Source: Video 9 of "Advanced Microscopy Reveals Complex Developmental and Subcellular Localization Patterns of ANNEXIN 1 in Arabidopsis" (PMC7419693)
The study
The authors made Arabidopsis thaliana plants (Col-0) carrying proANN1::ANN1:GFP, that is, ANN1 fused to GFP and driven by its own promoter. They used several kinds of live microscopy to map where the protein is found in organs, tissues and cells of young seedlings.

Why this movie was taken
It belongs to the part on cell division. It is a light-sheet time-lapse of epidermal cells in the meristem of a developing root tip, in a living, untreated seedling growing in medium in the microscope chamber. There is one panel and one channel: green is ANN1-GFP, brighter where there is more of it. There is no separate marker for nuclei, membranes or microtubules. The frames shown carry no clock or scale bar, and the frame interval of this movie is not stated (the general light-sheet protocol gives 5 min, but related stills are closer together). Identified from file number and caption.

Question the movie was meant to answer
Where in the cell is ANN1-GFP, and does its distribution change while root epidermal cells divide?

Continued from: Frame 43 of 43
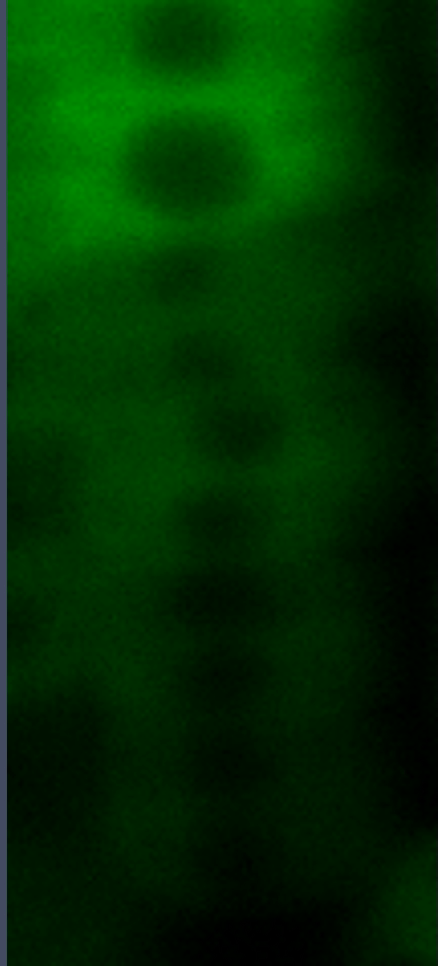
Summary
These root meristem epidermal cells divide across the root axis, adding cells to their file. ANN1-GFP fills the interphase cytoplasm and is largely excluded from nuclei, so it reports when an envelope opens and re-forms. The movie has no clock, so times are frames.

One pair of young daughter nuclei was already present at frame 1 and enlarged by frame 7. The lowest cell had no visible nucleus at frames 1–4, so it was probably in mitosis; it showed separated ANN1-poor strips at 5–6, a band spreading to its side walls by 10, and daughter nuclei by 12–18. Two cells were followed from interphase to daughter nuclei. The first probably lost its envelope at frames 3–7, showed a dimmer metaphase-like strip at 8–10, separated its chromosomes at 11–12, carried a cytokinetic band at 18–20 and was re-forming nuclei by 21–23. The second, directly above it, began breakdown at 23, had the same strip at 26–28, separated at 30–31, carried a spreading band at 33–36, and had daughter nuclei at 38–43. The two strongly expressing cells kept intact nuclei throughout. Stages are inferred from ANN1-poor areas. Brightness also flickered across the whole file and fell by 40–50% overall, so only relative patterns are reliable.

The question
The movie answers this partly. It shows clearly that ANN1-GFP distribution changes during division: cytoplasmic and nucleus-poor in interphase (frames 1–2), entering the former nuclear space after probable envelope breakdown (3–7, 23–28), and excluded again from daughter nuclei (21–23, 38–43). In the spindle stage, two brighter zones flanked a strip about 8–12% dimmer, as expected of spindle halves around aligned chromosomes (8–10 and 26–28). All three dividing cells then had more ANN1-GFP between the separating chromosome sets (5–7, 12 and 31), followed by a band spreading toward the side walls (7–10, 18–20 and 33–36), as expected of a phragmoplast. The study's petiole movie shows the same order more clearly: a bright spindle with an ANN1-poor plate, then a bright phragmoplast. Its fixed root cap cell shows ANN1-GFP among labelled phragmoplast microtubules. Here, actual association is not established, because organelle-poor cytoplasm could look the same, microtubules are unlabelled, and there is no free-GFP control. Membrane or cell-plate enrichment was not resolved.

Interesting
First, four neighbouring cells were dividing or had recently divided. The order was not a simple wave along the file, since the pair that had finished first lay between two cells that divided later. Both fully followed cells took similar times, seven or eight frames from envelope breakdown to first chromosome separation. Shared lineage or a local cue could favour division together. Confidence is low, since chance is possible. Timing many files with a histone marker would test this.

Second, the two strongly expressing cells bordered weaker cells sharply and did not divide. ANN1-GFP may move poorly between cells, or expression may follow cell identity or cycle stage. The contrast is clear, but its link to division is very uncertain, and overlying tissue could contribute. A transcriptional reporter with a cell-cycle marker, plus photobleaching one cell, would separate these.

Third, the first cell's late band was strongest at the side wall facing the neighbouring file. This end moved outward over frames 19–23, then faded. Its midzone began nearer the opposite wall (frame 12), so an evenly growing phragmoplast could simply have reached that wall first. One-sided attachment is known in Arabidopsis root meristems (PMC10355833), and the petiole cell also finished at one wall. Confidence is moderate for an uneven finish, but low for its cause, since focus could contribute and cytoplasm on that side stayed brighter afterward. The second cell leaned the same way at frame 37, but only weakly. Three-dimensional imaging with microtubule and cell-plate markers, and free GFP as control, would test it.

